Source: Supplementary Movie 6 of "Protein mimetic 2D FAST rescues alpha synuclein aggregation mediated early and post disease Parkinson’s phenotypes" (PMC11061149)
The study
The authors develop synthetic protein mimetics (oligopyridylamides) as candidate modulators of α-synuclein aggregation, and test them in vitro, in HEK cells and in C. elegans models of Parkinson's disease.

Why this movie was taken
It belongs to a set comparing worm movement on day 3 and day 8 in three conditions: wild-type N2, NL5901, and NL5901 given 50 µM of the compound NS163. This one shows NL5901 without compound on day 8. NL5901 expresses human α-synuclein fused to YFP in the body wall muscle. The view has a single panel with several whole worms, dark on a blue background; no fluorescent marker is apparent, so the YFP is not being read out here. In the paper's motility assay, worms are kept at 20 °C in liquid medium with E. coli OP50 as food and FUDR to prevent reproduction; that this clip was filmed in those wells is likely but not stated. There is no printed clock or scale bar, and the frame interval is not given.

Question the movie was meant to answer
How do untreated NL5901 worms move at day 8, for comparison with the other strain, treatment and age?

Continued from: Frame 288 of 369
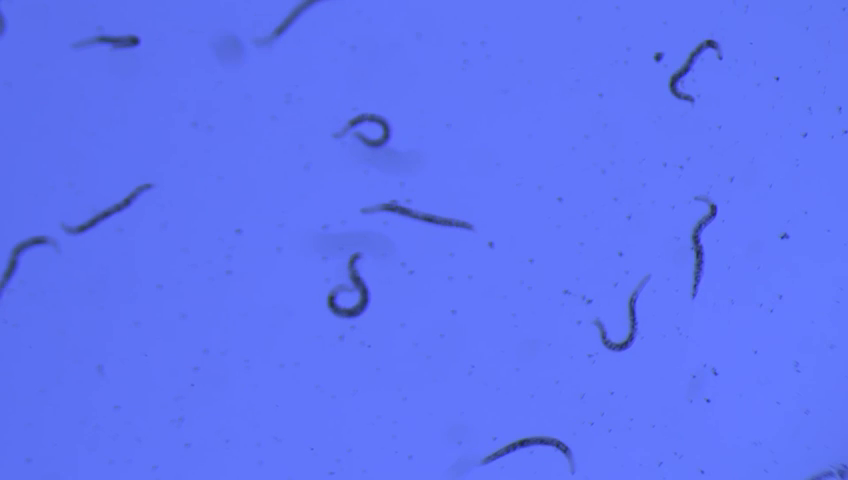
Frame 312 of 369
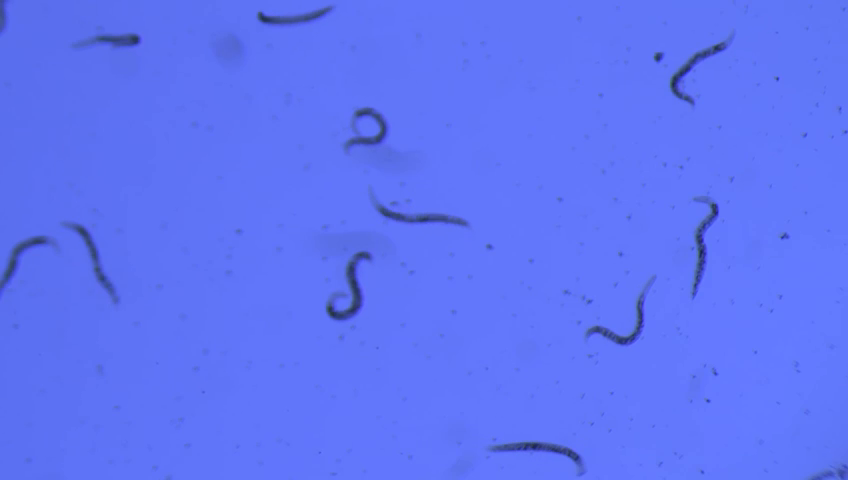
The central thrasher's circuit regains much of its pace: it goes from trough to arch and into the next trough in about 16 frames, against 22 before, with the paler end still leading. Its rear third bends to both sides again, and the middle bends about as deeply as before the slowing. Recovery without rest favours fluctuating motor drive over progressive muscle fatigue.

The other thrashers hesitate as it recovers. The lower-edge worm holds an arch for several frames, stretching one cycle to about 15 frames, then returns to about 11. The upper-edge worm holds a trough for more than ten frames, then lies almost straight. Such separate pauses suggest that drive fluctuates in each animal on its own.

The left worm passes a trough from its paler to its darker end within about 12 frames while turning through most of a right angle, then makes a small back-and-forth stroke. In the upper neighbour, the paler end curls in to close the ring, then the darker end turns outward, so curvature again shifts toward the paler end.

The lower central worm hooks its darker end the opposite way, the lower right worm turns its U into an S from the darker end, and the upper right worm slowly unhooks its paler tip. The right-hand, far-left and upper-left worms hold posture.

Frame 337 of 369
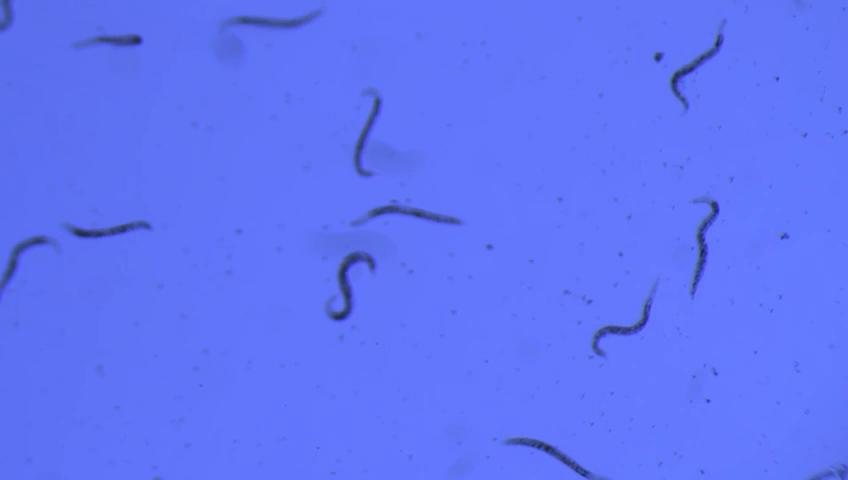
The upper neighbour releases its ring steadily, so even its deepest contraction is not a locked cramp. The darker end opens first and curls the opposite way, the middle straightens, and after about 25 frames only the paler tip keeps the old bend. This ordered retreat of curvature toward the paler end again fits backward-type drive, if that end is the head, though at a slow pace.

The lower central worm shows the same slow, darker-end-first sequence: the opposing hook at that end broadens while the ring behind it loosens, so motor drive is reaching more of its α-synuclein-bearing muscle. The left worm swings its darker end up over about 18 frames, hooking the tip, then drops it about a third of the way back.

The central thrasher keeps its regained pace, about 16 to 17 frames per cycle, which weakens progressive fatigue further. The lower-edge worm cycles in about 11 frames, a little slower than its early 9. The upper-edge worm resumes a rhythm of about 9 frames after its pause. The lower right worm deepens its S, while the right-hand, far-left and upper-left worms still hold posture.

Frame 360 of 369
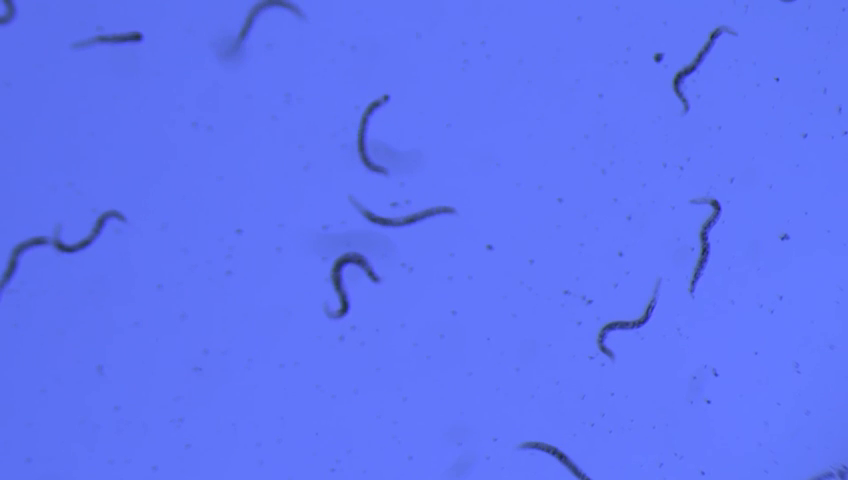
The day-8 worms' α-synuclein-bearing muscle still follows quite different drives. The central thrasher goes from arch to trough to arch and into the next trough, with both turning phases repeating after about 15 frames, so its earlier slowing now looks like a passing lapse in motor drive, not progressive fatigue. The lower-edge worm needs about 11 frames, slightly slower than its usual 9.

The left worm shortens briefly, probably by bending out of plane, then forms a deep S within a few frames and largely holds it for the next 15 while drifting toward the far-left worm. A quick stroke followed by a pause again points to intermittent drive. The far-left worm keeps its posture even where the two appear to touch, though they may lie at different depths.

The upper neighbour loses the old bend at its paler tip and becomes a single C, completing the spread from its darker end. In the lower central worm, the outer bend widens as the ring shrinks to a small hook. The upper right worm folds only its paler tip; the right-hand and upper-left worms hold posture.

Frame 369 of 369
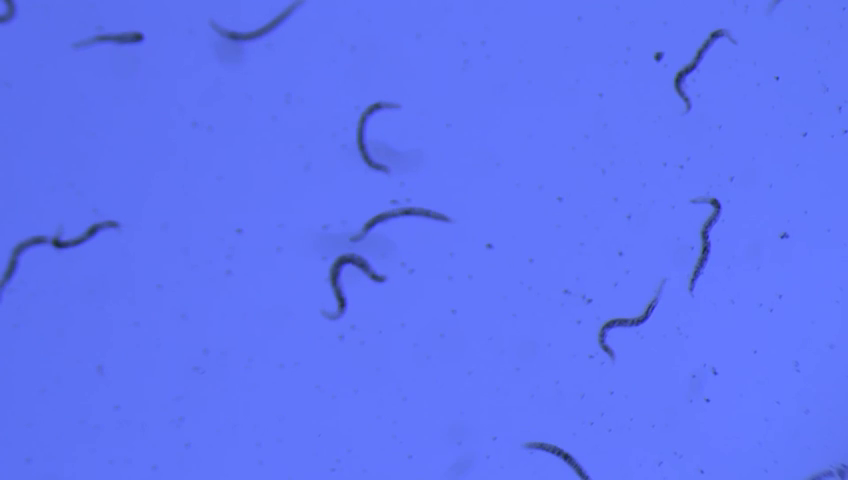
The central thrasher's motor circuit keeps alternating to the end of the movie. Its paler end lifts out of the trough first, the body straightens and the opposite arch forms within about 9 frames, roughly half a cycle at its recent pace. That end is already starting to turn again, so the next bend overlaps this one. The lower-edge worm goes from arch to trough to arch in about 9 to 10 frames. The upper-edge worm reverses within about 3 frames but then holds its trough, again suggesting intermittent drive.

The upper neighbour holds its C and slowly turns its upper tip further inward, while the left worm's S flattens. The others hold posture or adjust slightly.

These untreated day-8 animals thus range from rhythmic whole-body thrashing to near stillness, so α-synuclein in muscle has not uniformly abolished contraction or relaxation. Whether the quiet worms are pausing or impaired, and how far α-synuclein rather than age contributes, needs the N2, NS163 and day-3 comparisons.

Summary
Motor neurons bend each worm by contracting body wall muscle on one side while relaxing the other, and in NL5901 that muscle also carries α-synuclein-YFP. At day 8 the animals used this system very unequally. The central thrasher alternated both sides from the first frames in about 14 to 16 frames per cycle, its paler end leading. It slowed from about frame 220, to 19 and then 22 to 23 frames (frames 231–288). Its front still bent deeply then, but its rear stopped reversing by frames 261–288. It regained 15 to 17 frames by frame 312 without resting, which favours a lapse in motor drive over progressive fatigue. The lower-edge worm, noted from frame 101, cycled about every 9 frames until frame 270, paused once near frame 290, then took about 11. Others bent slowly or mainly at one end. The lower central worm formed a ring by frame 247, and its darker end began to open it by frame 261. The upper neighbour formed and released a ring between frames 288 and 337. The far-left worm held nearly one posture throughout.

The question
Untreated day-8 NL5901 worms move unevenly. A few thrash rhythmically with full reversals (central worm throughout, except for its slow spell; lower-edge worm, frames 101–369). Several make slow, partial or intermittent bends (lower central, upper right and right-hand worms, frames 127–261), and the far-left worm barely moves. Contraction, relaxation and wave-like sequencing all survive in at least some animals. In the companion day-8 clips, sampled free-moving N2 worms cycled in about 4 to 7 frames and NS163-treated worms in about 12, against 15 and 9 to 11 here. This would mean slower bending than N2, but only if all clips share a frame interval, which is not given. Near-still worms also appear in the N2 and NS163 clips, so stillness alone is not specific to untreated NL5901. The movie therefore answers the question partly: it describes the pattern clearly, but gives no thrash rate, and about a dozen worms, some only partly in view, are a small sample. It cannot separate α-synuclein from ageing.

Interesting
First, neighbouring animals of presumably the same age and strain ranged from sustained thrashing to near stillness. This could reflect uneven α-synuclein inclusion load, uneven ageing or quiescent pauses; worms in liquid are known to alternate swimming with quiescence (PMC2834598). The difference is clear, the cause unknown. Imaging YFP inclusions in individually tracked worms, then prodding quiet ones or stimulating them with light, would test this.

Second, the upper right and right-hand worms often flexed mainly their paler tips. If these are heads, body motor drive or body muscle may fail before head control. I am moderately sure of the pattern, less of its cause. Calcium imaging in muscle along the body, with levamisole to activate muscle directly, could separate the two.

Third, three slow worms sent bends from the darker toward the paler end: the lower right worm throughout, with a new same-sided bend only about every 190 frames, the upper neighbour from about frame 220, and the lower central worm from about frame 256. The last two had earlier started bends at the paler end. The pale stretch covers roughly the first 15 to 20% of the body, about what a pharynx would, so this is probably tail-led, backward-type drive, which A-type motor neurons can generate as local oscillators (PMC5780044). The wave direction is clear; head identity is only probable. Identifying the pharynx at higher magnification and imaging calcium in A- and B-type motor neurons would test it.

